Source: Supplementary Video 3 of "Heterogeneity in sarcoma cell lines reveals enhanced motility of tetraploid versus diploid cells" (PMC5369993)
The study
The authors compare two human sarcoma cell lines from metastatic tumours, MFH152 and MFH137, with IMR90, a non-transformed human fibroblast line. The tumours carry a signature of overexpressed genes, many of them mitotic, and the authors examine cell cycle timing, mitosis, DNA content, migration and invasion.

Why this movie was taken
It is the IMR90 control of a set of three movies, one per cell line. Untreated cells were seeded on a glass slide (CytooChips Arena) with a circular fibronectin-coated area that constrains them, so individuals can be followed over time. Single panel, transmitted light with a 20x 0.4 objective, apparently phase contrast; no fluorescent marker. One frame every 8 min, with the clock printed in minutes from 0 to 2312 (about 38.5 h). No scale bar is given. In the analysis, mitosis is timed from cell rounding to the start of re-spreading, and the cell cycle from one rounding to the next.

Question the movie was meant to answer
How long do the cell cycle and mitosis last in these cells, and how much do they vary between individual cells?

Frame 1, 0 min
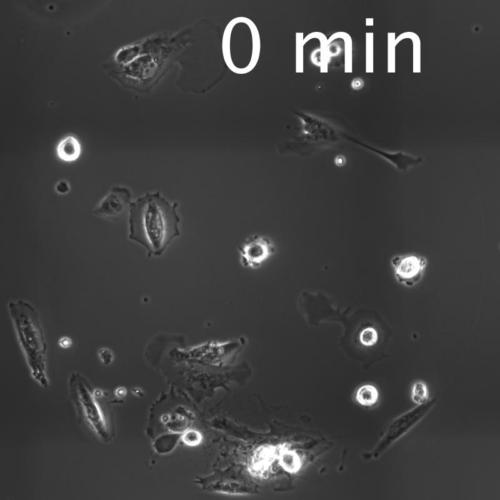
These are IMR90 cells, non-transformed human lung fibroblasts, sparsely seeded on a fibronectin island. Integrins grip the fibronectin and link it to actin, so each cell can spread, pull and crawl without leaving the coated area. A normal fibroblast needs this adhesion, plus growth factors, to pass from G1 into S phase. At mitotic entry, Cdk1 activity dismantles most focal adhesions while cortical actomyosin and osmotic pressure round the cell up; after anaphase the daughters re-spread. Rounding therefore marks mitosis without a fluorescent label, and the movie asks how long it lasts and how far apart successive roundings fall in each cell.

At time zero the population is unsynchronised in shape and probably still settling. Some fibroblasts are already elongated, one trailing a long thin process; others are broad and thin, with veil-like lamellae or a scalloped margin around a thick cell body. Several cells are compact and phase-bright because they are tall, two of them fringed with small protrusions or blebs. So soon after seeding, these are more likely cells still attaching than mitoses, though death or division cannot be excluded from one frame. The bright clump near the lower edge probably includes poorly attached or dying cells. Only rounding from a spread state, followed by two daughters, will identify a division.

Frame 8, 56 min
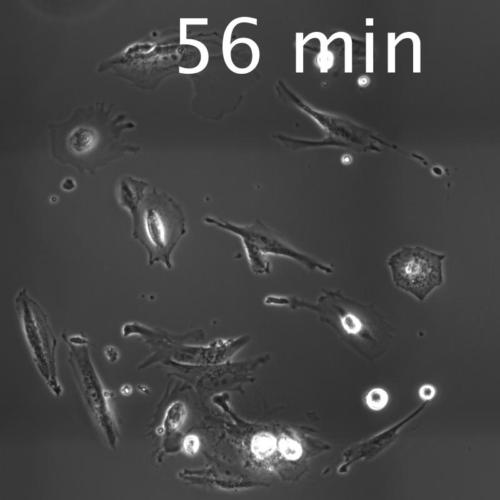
The fibroblasts are settling onto the fibronectin rather than dividing. Three cells that were compact and bright have each flattened into a single spread cell, with no pair of daughters, which supports the earlier reading that they were attaching. Within the hour one becomes a broad disc with a ribbed margin on one side, one a polygon pinned at its corners, and the third, formerly blebbing, a three-armed cell. Arp2/3-driven actin growth probably pushes the edge out; integrin adhesions then hold it while myosin II pulls in the margin between them.

Cells already spread are changing direction. The long-tailed fibroblast has extended two arms opposite its tail, which thins and beads as it fails to follow, and another cell's broad lamella collapses into a narrow stalk. The isolated round cell and the bright pair near the lower edge remain rounded. No spread cell has clearly rounded up, so no mitosis can be timed yet.

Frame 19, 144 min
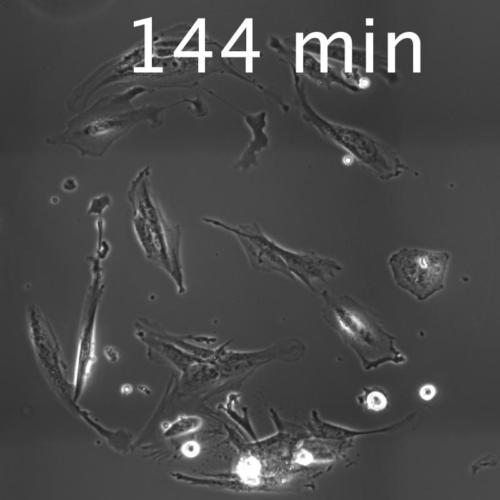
The fibroblasts have moved from spreading to polarised migration, without dividing. The ribbed disc cell breaks symmetry, draws in its ribs and extends one arm, becoming elongated. The long-tailed cell reverses: its beaded tail retracts by about 96 min, a broad front forms on that side, and a former arm becomes its trailing process. One spindle cell throws out a long process, mostly between 72 and 112 min, which touches a neighbour, then thins and beads as if losing adhesion. Rac-driven protrusion and RhoA–myosin contraction probably separate to opposite ends of each cell.

The upper-left fibroblast goes further: its long arm stretches to a thread by 128 min and breaks by 136, leaving a flat fragment still stuck to the fibronectin, probably an anucleate piece torn off because its adhesions outlasted the stalk. The stalked cell pulls in its stalk, flattens and meets its three-armed neighbour. Cells at the periphery curve along an arc, consistent with the fibronectin boundary guiding them.

In the bright lower pair, one cell stays round; the other is bilobed around 80 min, then loses most of its bright outline, leaving a smaller bright body. No two spread daughters appear, so late attachment, breakdown and a hidden division all remain possible. The isolated round cell remains rounded.

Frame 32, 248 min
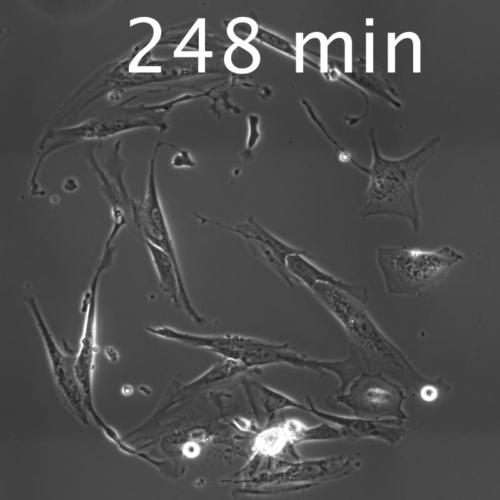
The fibroblasts are still converting to polarised, crawling shapes, and none has visibly divided in just over four hours. The fringed round cell near the lower right edge stays round past 216 min, then flattens within about half an hour into one spread cell. It has no sister, so it is attaching late, not leaving mitosis; the smaller round cell beside it still has not spread. Next to it, the broad lamella of a neighbouring fibroblast advances steadily and touches it during the spreading, possibly by coincidence.

The bright-centred cell thins and lines up end to end with its neighbour, and the pinned polygon begins to elongate. The cell with the trailing process goes the other way: it shortens, then becomes star-shaped with concave margins, as expected when myosin pulls between several adhesions. It never becomes phase-bright and round, so this is a polarity change.

The tip of the spindle cell's beaded process appears to break off and wander away, probably as an anucleate fragment retaining some actin machinery.

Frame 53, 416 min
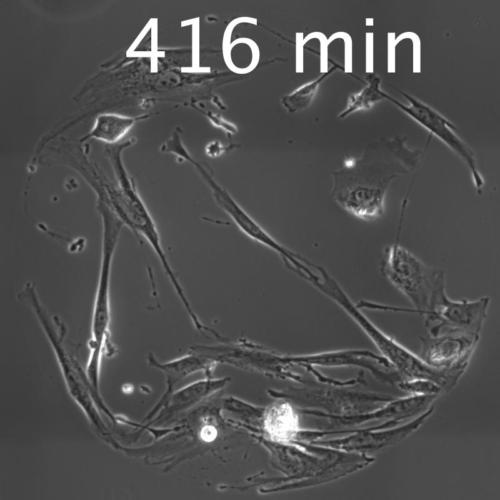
The first clear mitosis occurs among the elongated fibroblasts at the upper right rim. One cell draws in between 288 and 296 min, is round and phase-bright at 304, still holding a thin process, and becomes two daughters at 328–336. They stay largely rounded to 360, begin to flatten at 368 and have re-spread by 384 as two small separate cells. Rounding to the start of re-spreading therefore took roughly 65–80 min. Cyclin B destruction and Cdk1 inactivation probably drive anaphase, cytokinesis and renewed adhesion. A cell at the upper left has drawn in, brightened and left fine fibres attached; it may be entering mitosis, but has not fully rounded.

At the lower right, a touching bright pair drifts in from outside the island, where it is first seen at 312 min, and reaches the rim by about 340. It then flattens among the rim cells, so this is attachment of cells that came from elsewhere and cannot be timed as a mitosis here. The isolated round cell also attaches at last, between 360 and 416 min, showing that it was viable. The star-shaped cell and the polygon meet, slide past each other and separate in opposite directions, the former star trailing a long thin tether, as in contact inhibition of locomotion.

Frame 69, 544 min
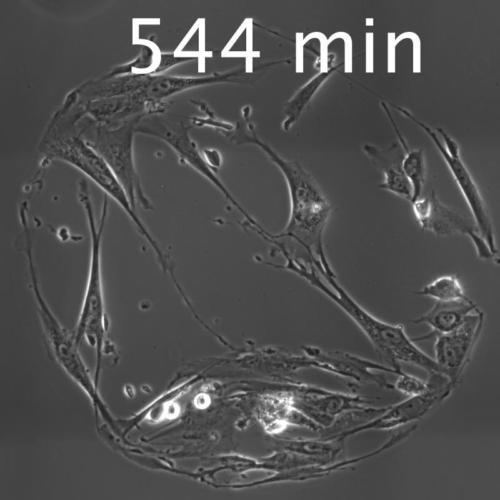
Mitoses are now coming close together in the IMR90 population, as expected of adherent, unsynchronised cells whose phases happen to overlap. The upper-left cell suspected of entering mitosis did so: still lens-shaped at 432, it is a bright daughter pair at 440 and flattening by 456, so its mitosis took under about 40 min. The former star-shaped fibroblast draws in at 440 with its tether still attached, is spherical at 448, misshapen at 480, probably in anaphase, two joined cells at 488, and spreading by 512: roughly 55–70 min. The first division, at 65–80 min, remains the slowest so far.

In the crowded lower left, a thickening spindle cell rounds by 520 and appears as a bright pair at 544, probably daughters not yet re-spread; the persistently round cell beside them is separate. Another cell at the right rim has drawn in and brightened, possibly entering mitosis.

The broad lamellar cell polarises and crawls into contact with the long central spindle cell. The bright clump breaks up into a granular heap between about 450 and 500 min. No spread cell clearly emerges from it, so dying cells and debris lying on the layer fit better than late attachment.

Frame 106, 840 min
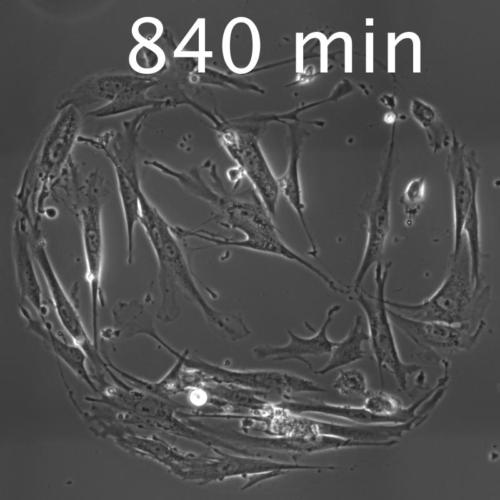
The IMR90 fibroblasts divide one after another through these five hours. The crowded lower-left pair flattens by 560 min, about 40–50 min after rounding. The right-rim cell suspected at 544 is a sphere at 552–560, a clear daughter pair at 568 and flattening by 584: roughly 30–40 min. A cell in the lower bundle draws in at 664, is a pair at 688 and flattens by 704, also about 40 min. One at the upper rim rounds around 712 and looks double at 736, partly hidden by the clock.

Two more overlap. A lower-left cell draws in from 752, is round at 768, a pair at 808 and re-spreading by 832; a lower-right one is round at 784, a pair at 816–824 and flattening by 832–840. Their mitoses took about 50–65 min. Such similar times in unrelated cells fit a mitosis that runs at its own pace once Cdk1 is active; in other human cells its length is nearly constant at about 45 min (PMC5077699).

The persistently round lower-left cell stays round without daughters, so it is probably poorly attached or dying.

The upper-left fibroblast with the long thin process reverses: its trailing tip grows a lamella by 744 and the body follows by 840, probably because Rac-driven actin assembly took over there. No daughter has recognisably rounded again, so cycle length remains unmeasured.

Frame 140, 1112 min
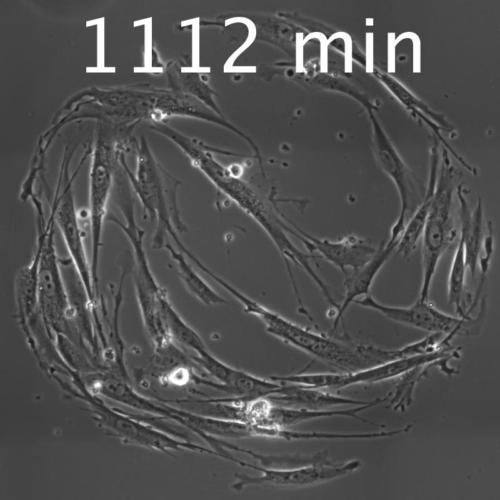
The IMR90 fibroblasts spend most of these four and a half hours migrating and aligning, but one late division is clear. Right of centre, an upright spindle draws in at 936 min and is round from 944 to 960, still tied down by two thin fibres left as it pulled in. It becomes two daughters at 968 and is spreading at 976, so its mitosis took about 30–40 min. The retained fibres probably mark where its old adhesions were, and one daughter re-spreads along them.

The branched central cell withdraws its side arms and is largely a single-axis spindle by 976 min, probably as myosin II contraction removes competing fronts and leaves one actin-aligned axis. Its broad neighbour slides to the upper rim by 928, leaving behind a small bright sphere that barely moves, so that sphere is probably debris or a dying cell rather than part of it.

Other fibroblasts close into curved, nearly parallel streams around the margin, and spindles reach back into the sparse upper right by 1112. Contact guidance between neighbours, plus the fibronectin edge, would explain this.

The persistent lower-left round cell stays bright and becomes misshapen by 1112 without resolvable daughters, still favouring poor attachment or death. No daughter has clearly rounded again; lineages are increasingly hard to follow.

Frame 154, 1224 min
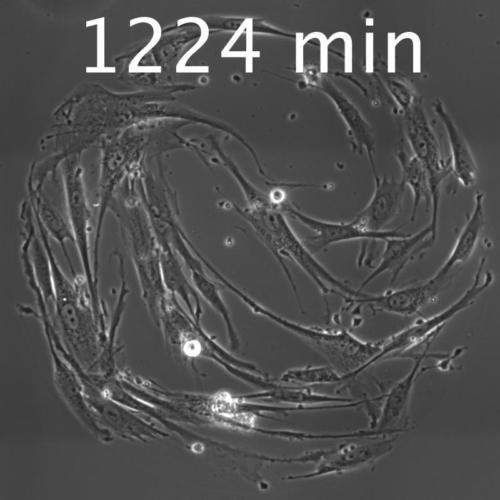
The IMR90 fibroblasts keep migrating and reshaping without a resolved division. The long central spindle frees its rear from the upper-left cluster: by about 1152 min that end has pulled in and the cell has shortened and widened, probably because myosin II tension overcame ageing adhesions. The small bright sphere moves with the retracting end, mostly by 1168, so it is probably stuck to this cell, revising the earlier view of it as an immobile leftover.

The broad upper-left fibroblast converts its arched process into a wide, ruffled lamella, as Rac-driven actin growth would do. Several marginal cells, especially at the right rim and bottom, shift counterclockwise. This may be confinement-guided circulation, as seen in other confined cells, but not all cells follow.

The persistent lower-left round cell is spherical again by 1128 and later shifts alongside neighbouring fibroblasts without producing daughters; it may be resting on them. Its distorted shape was therefore not cytokinesis. Cycle length remains unmeasured.

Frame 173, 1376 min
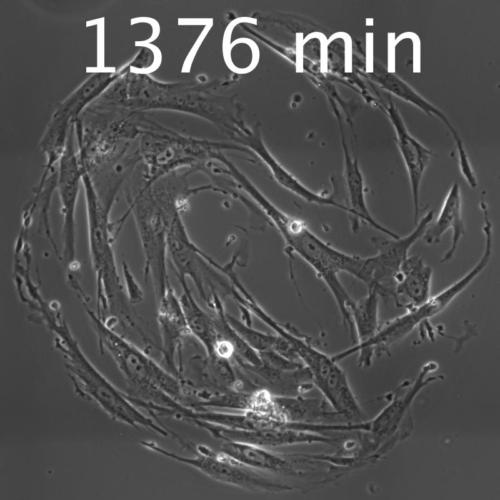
The IMR90 fibroblasts spend these two and a half hours circulating and closing gaps, again without a clear division. At the lower left, a cell with two conspicuous nucleoli spreads into the space beside it, probably through Rac-driven actin growth. The slender upright process there stretches thin by 1272 min; by 1296 only a small piece remains near its tip. The cell probably moved on faster than its rear adhesions released, tearing off an anucleate fragment.

The bright clump and neighbouring cells move counterclockwise along the bottom, supporting confinement-guided circulation, yet an upper-right spindle crawls inward against that direction, so the flow is not fully collective. Above the central spindle, another fibroblast pushes a long process across the sparse centre.

The persistent round cell is briefly oval at 1272, then spherical again, carried with its neighbours without daughters. The earliest daughters are only about 17 h old; normal fibroblasts often need around a day, so missing second roundings are unsurprising.

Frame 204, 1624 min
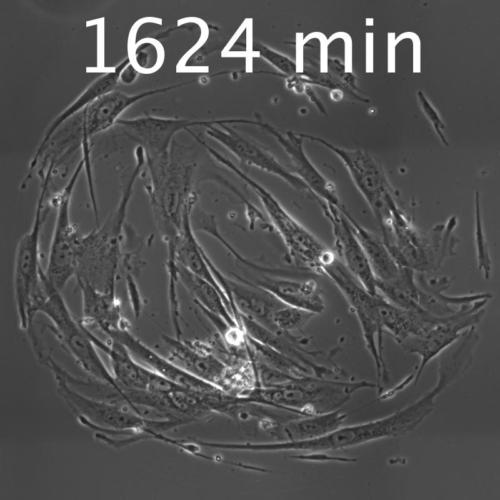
The IMR90 fibroblasts spend these four hours migrating, with no clear rounding, daughter pair and re-spreading. At the upper right, spindles leave the rim and, by 1624 min, have joined a stream of nearly parallel cells across the right half, leaving that margin sparse. This further weakens the idea of one collective circulation, although the lower-right cell keeps moving along the edge, its front widening into a broad lamella.

Two rim cells leave slender pieces behind as their bodies withdraw. The long curved process on the right is continuous at 1456, but only its tip remains by 1504. Myosin II probably pulls the body forward while rear adhesions hold, tearing the tail. The pieces persist and change shape, so they are probably anucleate fragments with working actin.

The persistent round cell, briefly oval at 1456, becomes spherical again without daughters. The earliest daughters, about 21 h old, have shown no clear second rounding, but lost lineages and brief mitoses between observations leave cycle length unmeasured.

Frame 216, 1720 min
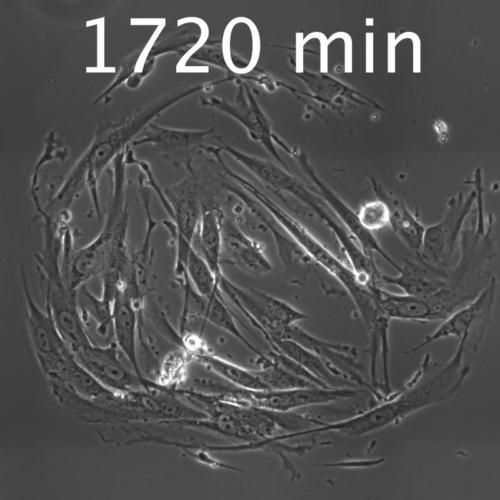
Mitoses resume in the IMR90 fibroblasts after hours without a clear one. At the left, a spread cell draws in at 1656 min and is a bright sphere at 1664, slightly oval at 1672. At 1680 it is two joined, bright-edged daughters, which are flattening by 1688 as Cdk1 activity falls and adhesions rebuild. Rounding to re-spreading therefore took roughly 25–40 min, in line with the shorter earlier divisions.

On the right, another cell has drawn in at 1712 and is round and phase-bright at 1720 but was still spread at 1704, so it is probably entering mitosis. Either cell could be a daughter from the first wave, giving a cycle of about 20 h, but their lineages were not followed.

The isolated slender fragment at the upper right collapses abruptly between 1664 and 1672 into a small bright body, then turns irregular. An anucleate piece cannot replace its mRNA, so it probably lost adhesion and is degenerating. Fibroblasts extend broad lamellae back toward the vacated right rim.

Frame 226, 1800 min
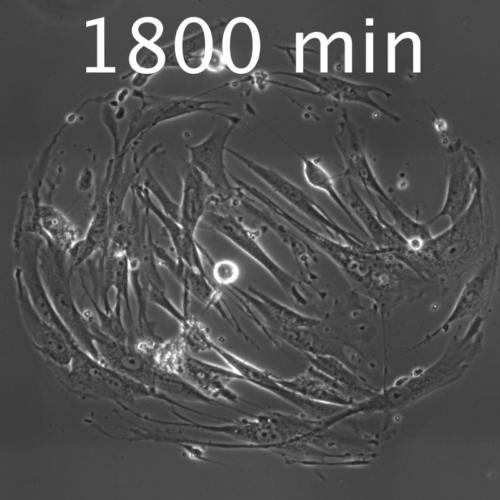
The IMR90 population is in a second cluster of mitoses. The right-hand cell suspected at 1720 stays round and bright through 1736, changes shape by 1744, and is elongating by 1760. By 1776 it has blended into flat spindles, so its rounded phase lasted roughly 30–50 min, although two daughters are not cleanly resolved. A central spindle then thickens at 1776, draws in by 1784 and is a sphere by 1800, as expected when Cdk1 weakens adhesion and tightens the cortex. Another cell, upper right, has drawn into a bright oval with thin processes at both ends and is probably also entering mitosis; a bright round body at the upper rim is a further candidate, partly hidden by the clock.

These roundings fall about 20–24 h after much of the first wave, suggestive of a second cycle, but no lineage links them.

The cell that had stayed round since the start, now against the granular clump, loses its outline between 1720 and 1752 and leaves only a granular patch. No daughters appear, so it probably died and broke up, and its long rounding was never a mitosis.

Meanwhile, fibroblasts spread thin lamellae into the central gap, and one trailing process narrows to a thread as its cell's body moves away.

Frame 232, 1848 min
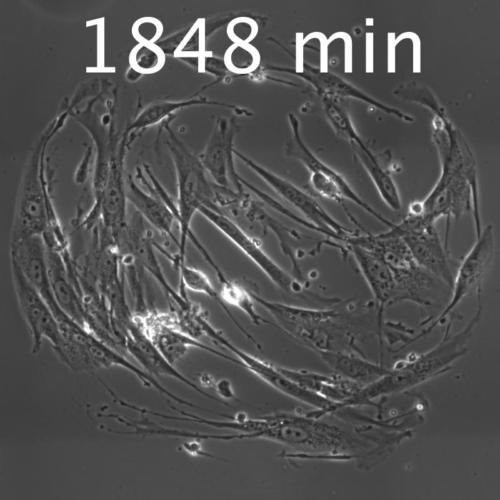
The first cells of the second cluster are completing mitosis: several IMR90 cells leave the rounded state within minutes of each other. The upper-right suspect did divide. It is spherical from 1808 to 1824 min, a bright daughter pair at 1832, and already flattening at 1840, so its mitosis took about 30–40 min. Separation and renewed spreading fall within about 16 min, as expected when cyclin B destruction drops Cdk1 activity and lets adhesions rebuild.

The central sphere holds its shape to 1816, turns densely bright at 1824 and irregular at 1832, then puts out flat arms by 1840: roughly 40–55 min rounded. Its bright remnant may be one daughter still overlying the other. A neighbouring spindle has thickened and may be entering mitosis.

A lower-right bundle cell rounds incompletely around 1824–1832 and flattens by 1848, with daughters unresolved. The upper-rim body looks double at 1816 and is gone by 1832, probably a division, but the clock hides too much to time it. No lineage gives a cycle length.

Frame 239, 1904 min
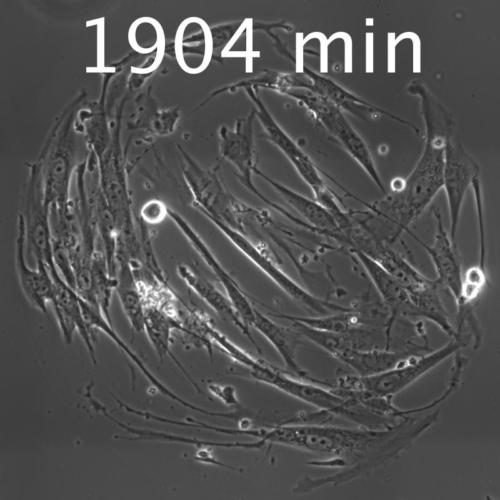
The second mitotic cluster is peaking: three IMR90 fibroblasts reach daughter pairs within about 40 min. The thickened spindle suspected at 1848 is rounded at 1856, a touching pair at 1864 and flattening from 1872. An upper-left cell goes from elongated to round between 1848 and 1856, pairs at 1872 and has re-spread by 1888, so its mitosis took roughly 16–40 min. A right-rim cell draws in at 1864, is spherical from 1872 to 1888 and becomes a pair only at 1904, so it is slower. Probably its spindle checkpoint took longer to be satisfied, delaying APC/C activation and anaphase.

A fourth cell, left of centre, rounds between 1872 and 1896 and is still a sphere at 1904, probably before anaphase.

The earlier central cell's bright remnant flattens by 1864, arguing against a dying body. Nearby, a non-dividing cell loses a long taut process between 1888 and 1896; so abrupt a loss suggests failed adhesion under myosin tension. No followed lineage links these cells to the first wave.

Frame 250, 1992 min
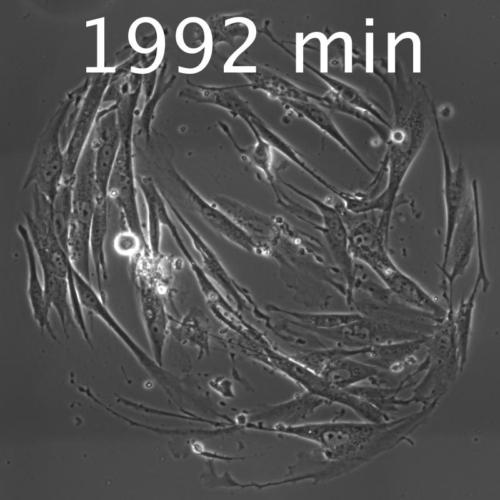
The IMR90 fibroblasts carry the second mitotic cluster through, and three of the divisions can now be bracketed. The left-of-centre sphere is a daughter pair by 1912 min and is flattening by 1928, giving about 35–50 min from rounding. A left-rim cell is still spread at 1904, drawing in at 1912, round at 1920, a daughter pair at 1936 and re-spreading by 1952, so its mitosis took about 30–40 min. The right-rim pair is flattening by 1920, about 40–55 min after rounding. These ranges overlap, so the earlier suggestion of a checkpoint delay in that cell is only weakly supported. Such similar times fit satisfying the spindle checkpoint without major delay.

A cell at the upper rim is round at 1936–1944 and a bright pair at 1952, gone by 1976: probably another division, though partly hidden by the clock.

A further cell beside the bright clump draws in at 1976–1984 and is spherical at 1992, with a thin fibre attached, probably entering mitosis. An upper-central fibroblast also contracts and brightens, but it keeps long processes, so this may be myosin-driven retraction instead. No lineage yet gives a cycle length.

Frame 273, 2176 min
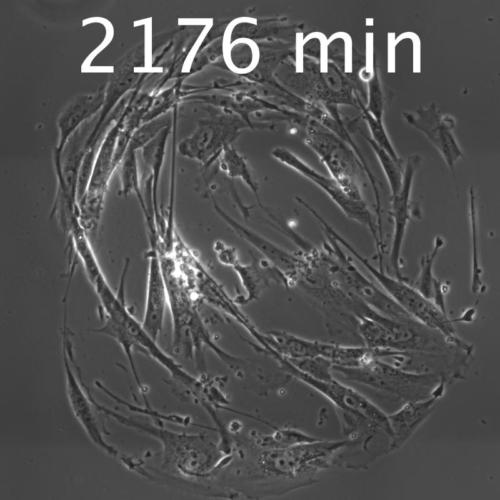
The second mitotic cluster ends with four divisions close together, and the IMR90 fibroblasts then return to migration. The contracting upper-central cell did divide: it is round at 2000–2008 min, a bright daughter pair from 2016 and flattening by 2040, about 40–50 min. Its long processes at 1992 were therefore mitotic leftovers, and mere retraction is ruled out. At the upper right, another cell is round from 2008 to 2024 and a pair at 2032. One daughter flattens within minutes while a bright rounded body, probably its sister, persists to about 2090. A right-rim cell, lens-shaped at 2016, is spherical at 2024 with a fibre attached, a pair at 2032 and two small spiky cells by 2048, so its mitosis took only about 25–35 min. The sphere beside the clump changes shape at 2016, about half an hour after rounding, but a bright body remains until 2056–2064; daughters are hidden by the clump.

A central spindle then crawls toward the upper left, its tail thinning until it seems separated by 2176, while its front broadens into a lamella beside the new daughters. Another cell's body moves away from the clump, drawing its process into a taut thread by 2144, probably because rear adhesions hold against myosin tension.

The divisions fall roughly a day after the first wave, but no lineage confirms a cycle length.

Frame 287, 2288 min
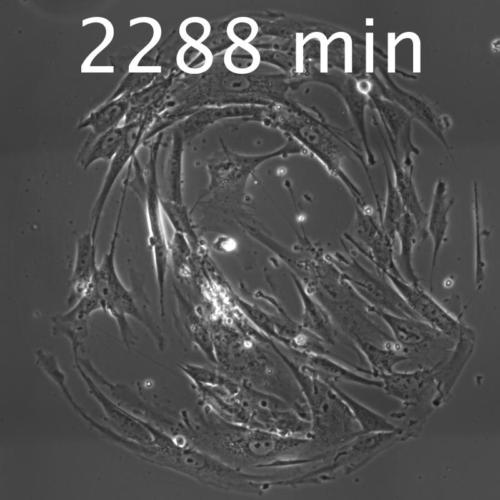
The IMR90 fibroblasts are migrating and aligning again, with no resolved division. The long left-rim cell loses its forward attachment between 2232 and 2248 min, shortens, and by 2272 is many-armed with concave margins and fine trailing fibres, probably because myosin II tension overcame its distal adhesions. A stubby spindle at the upper right instead stretches into the curved stream, another case of contact guidance.

The two cells at upper centre overlap by 2216. One flattens into a fan-shaped lamella with a long arm toward the arc, while a tail becomes a beaded thread left behind.

Beside the clump, two small bodies come together by 2216 into a granular mass that condenses and brightens by 2288. It arises from irregular pieces rather than a spread cell, so it is probably a degenerating fragment or dying cell, not a mitosis.

Most well-bracketed mitoses took roughly 30–60 min, but near the end of the movie no followed lineage gives a cycle length; the roughly day-long gap between waves is only suggestive.

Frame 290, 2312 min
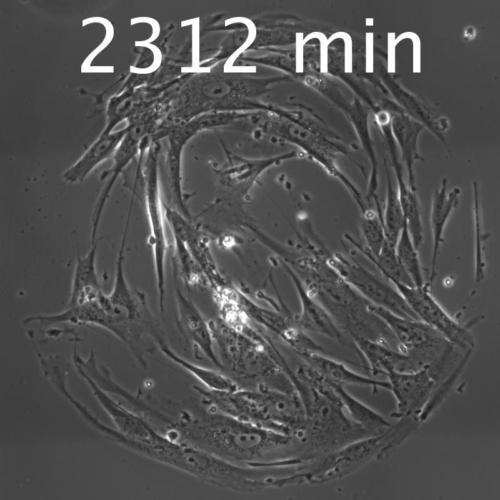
The IMR90 fibroblasts end the movie migrating and remodelling their edges, with no resolved division in these last 24 minutes. The many-armed left-rim cell or its overlapping neighbour steadily extends an arm outward along the margin, and an upper-left fibroblast pushes its blunt front the same way, probably through Rac-driven actin growth. Below the clump, a cell becomes a spindle with a long process reaching toward the left.

The fan-shaped upper-central cell draws in its side and gathers its body into bright ridges by 2304 min while keeping its long arm. Myosin II contraction is the simplest explanation; it never rounds, so mitotic entry cannot be judged. The granular body beside the clump dims at 2296, then is small and bright again at 2312, with no daughters, so it still looks degenerating, but its earlier brightening was not steady condensation.

Well-bracketed mitoses mostly took 30–60 min. No followed lineage linked two roundings, so cycle length and its variation remain unmeasured here; the wave spacing only suggests about a day.

